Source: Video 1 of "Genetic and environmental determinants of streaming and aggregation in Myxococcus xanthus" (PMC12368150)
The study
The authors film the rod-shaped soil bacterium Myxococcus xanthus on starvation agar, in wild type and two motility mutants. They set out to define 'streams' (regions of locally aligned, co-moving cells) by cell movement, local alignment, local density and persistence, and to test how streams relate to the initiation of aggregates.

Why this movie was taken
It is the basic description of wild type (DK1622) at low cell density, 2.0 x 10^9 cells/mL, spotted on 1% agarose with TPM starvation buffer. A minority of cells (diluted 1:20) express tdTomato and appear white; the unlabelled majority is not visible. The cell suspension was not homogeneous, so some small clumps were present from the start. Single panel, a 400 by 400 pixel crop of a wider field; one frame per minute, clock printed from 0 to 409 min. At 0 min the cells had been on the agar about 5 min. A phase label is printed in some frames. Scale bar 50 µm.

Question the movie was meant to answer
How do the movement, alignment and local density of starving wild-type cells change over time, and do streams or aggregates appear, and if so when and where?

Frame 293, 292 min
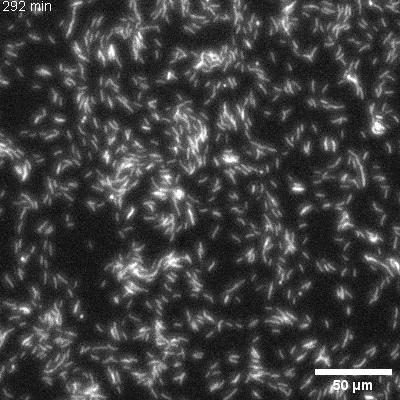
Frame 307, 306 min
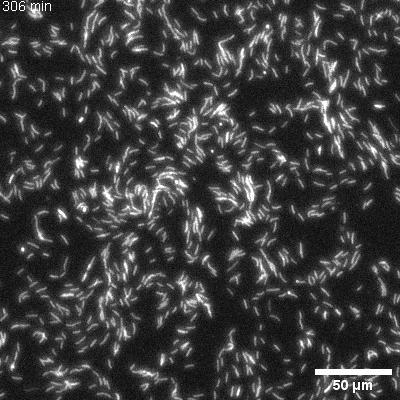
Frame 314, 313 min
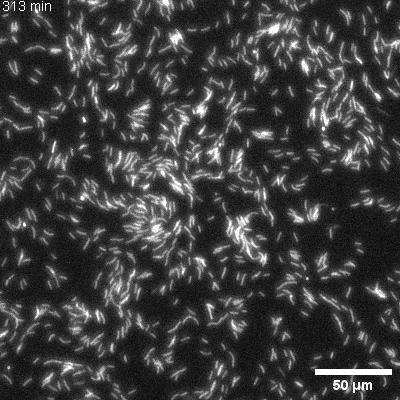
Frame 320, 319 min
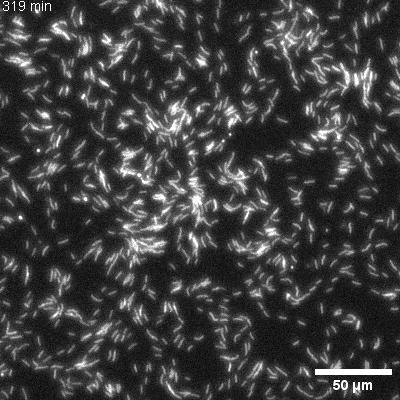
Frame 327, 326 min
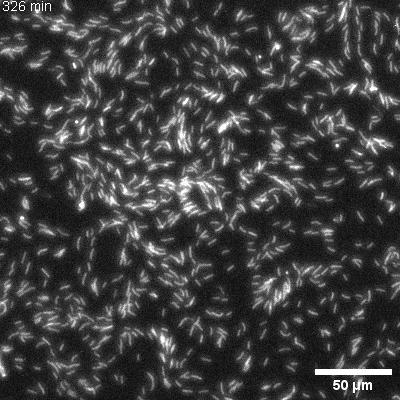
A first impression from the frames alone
Crowds beside arches and gaps resemble orientational defects. At 303-319 min rods form an arch and nested arcs that border label-poor gaps, with the dense whorl just beside them. Earlier work on M. xanthus layers reports that comet-like (+1/2) defects draw cells in and promote new layers, while three-fold (-1/2) defects open holes. The arrangement here would fit that in a starving, low-density population, and would explain why foci move within minutes while the crowded neighbourhood persists. Defect charge was not measured here, so this is a hypothesis.

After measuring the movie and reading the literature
Crowded swirls carry an excess of comet defects
In this movie of starving, thinly spread Myxococcus, places where cell orientation bends like a comet (+1/2 defects) are slightly more crowded than three-armed (-1/2) places and cells drift head-first through them, but the pattern fails in most high-density tests and is not shown to start the aggregate.

Untested first: there is no second low-density wild-type movie, no view of the unlabelled majority, and no intervention, so cause remains inferred.

What is seen agrees with the first reader. Around frames 300-320 labelled cells form an arch, nested arcs and a dense whorl beside dark spaces. A winding-number map gives the whorl a net charge of +1 in 11 of 11 frames 301-311, normally as two comet-like defects inside the crowd, and it is gone by about frame 319. The dark spaces are no larger than chance placement of so few labels allows, so they cannot be called holes in the layer.

Across the movie, comet defects sit at 1.09 times mean label density and three-armed ones at 0.98, positive in 24 of 25 blocks and absent after shuffling orientations or shifting the density map. The densest point of each frame, picked automatically, also has excess positive charge. The chosen frames are not exceptional in this bias.

The mechanism is only partly supported. Cells flow head-first at comet defects, 0.44 px/min against 0.09 shuffled, as the literature describes, and also in A+S-. Density within 21 um of comet defects rises about 1.6% over ten minutes, shuffled zero. Against it, three-armed defects lose no density, comets lasting three frames gain none, the contrast is nearly equal before and after the defect, and direct convergence is undetectable here, by a test too coarse to exclude so small an inflow. The authors date this aggregate to about 260 min. Its site had negative mean charge at frames 150-250, strong positive charge only at 300-322, and less afterwards while density kept rising. In this one event the whorl did not initiate the aggregate.

Elsewhere the bias has the same sign in 2 of 5 movies: strongly in A+S-, which makes no stable aggregate, weakly in A-S+, which does. It is reversed in one high-density wild-type movie and null in two, one unreadable by this method. Overall that is 3 of 3 low-density and 0 of 3 high-density movies, with one crop per low-density strain.

The source paper already reports only occasional defects at aggregation sites and no consistent co-occurrence; its figures opened, including low-density Fig S1, do not plot charge. The nearest paper opened, PMC11754464, reports influx and layers at comet defects. What is new is a modest measurement in sparse-label starvation movies, not a new mechanism. Tangential packing at crowd edges is too weak to explain it.

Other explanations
1. Active-nematic flow: comet defects draw cells in, three-armed defects expel them (30% as main cause; a small contribution is likely). FOR: measured flow is head-first at +1/2, 0.44 [0.27-0.59] px/min here (shuffled 0.09 [-0.03 to 0.21]) and 0.14 [0.08-0.19] in A+S- (shuffled 0.02). Density within 21 um of +1/2 rises 0.016 [0.008-0.024] over +/-5 min (shuffled 0.000). AGAINST: flow convergence at +1/2 here is -0.003 [-0.012 to 0.004] per min, like shuffled; -1/2 shows no divergence. The method recovers an imposed inflow (-0.087 of -0.096), but its error is larger than the inflow the small density gain needs, so this test cannot exclude it. In A+S- convergence at +1/2 is marginal (-0.0032 [-0.0059 to -0.0003]). No density loss at -1/2; no gain for +1/2 lasting 3 frames, at 16 px smoothing, or at 7 um; at 14 um the gain is clear only over +/-2 min. Dense places also grow for other reasons.
2. Tangential anchoring at crowd edges (8%). FOR: whorl index 0.17-0.41 in frames 304-316. AGAINST: general index 0.030 +/- 0.011 here, -0.001 +/- 0.015 in A+S-. The related idea that high-density reversal reflects isolated holes is not supported: density skew in Video 2 is positive.
3. Sparse labelling, focus or smoothing (7%). AGAINST: absent after shuffling and shifting, same direction at 8, 12, 16 px. FOR: unstable single defects.

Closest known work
PMC11754464 (Han et al. 2025; opened in passages): nearest. Same species, wild type DK1622; mean flow around +1/2, net influx with cell accumulation and layers, outflux and holes at -1/2 (the latter from its ref. 14, Copenhagen et al. 2021), polarity fluctuations dominating. Head-first flow here repeats that known kind. Left as new: density sorted by defect charge in sparse-label starvation movies, including motility mutants, and its failure in the high-density crops. Copenhagen et al. 2021 was not found or opened; known only through citing papers. PMC12368150 (opened): qualitative, no charge measured. PMC11496945 (opened in passages): early low-density structures, no defect result in passages read. PMC11135144 (abstract only): defects and flow in swarming bacteria.

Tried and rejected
Gaps larger than chance: not shown. General edge anchoring: near zero. Isolated holes explaining the high-density reversal: not supported by skew. Long-lived +1/2 as attractors: no gain. Frames 304-320 as special for contrast: ordinary. Direct convergence: null here, insensitive. Head-first defect displacement: 0.61 +/- 0.11 px at 1 min here, shuffled -0.24; absent in A+S- (-0.05 +/- 0.10); in A-S+ only at 3-10 min (0.41-0.51), where shuffled at 3 min gives 0.40 +/- 0.25. Shuffled +1/2 in A+S- also gain 0.013 over +/-10 min at 14 um, and in this movie 0.006 at 21 um, so long-lag gains are partly drift. Narrow-window intervals in a check rest on 2-3 blocks and are not used. Blurred frames dropped: 361 of 410 kept here, 317 of 410 in A+S-. Videos 3 and 4 were sampled every third frame. A check printed nothing, but the files of three movies existed; a check's later output was cut and checks replace it.

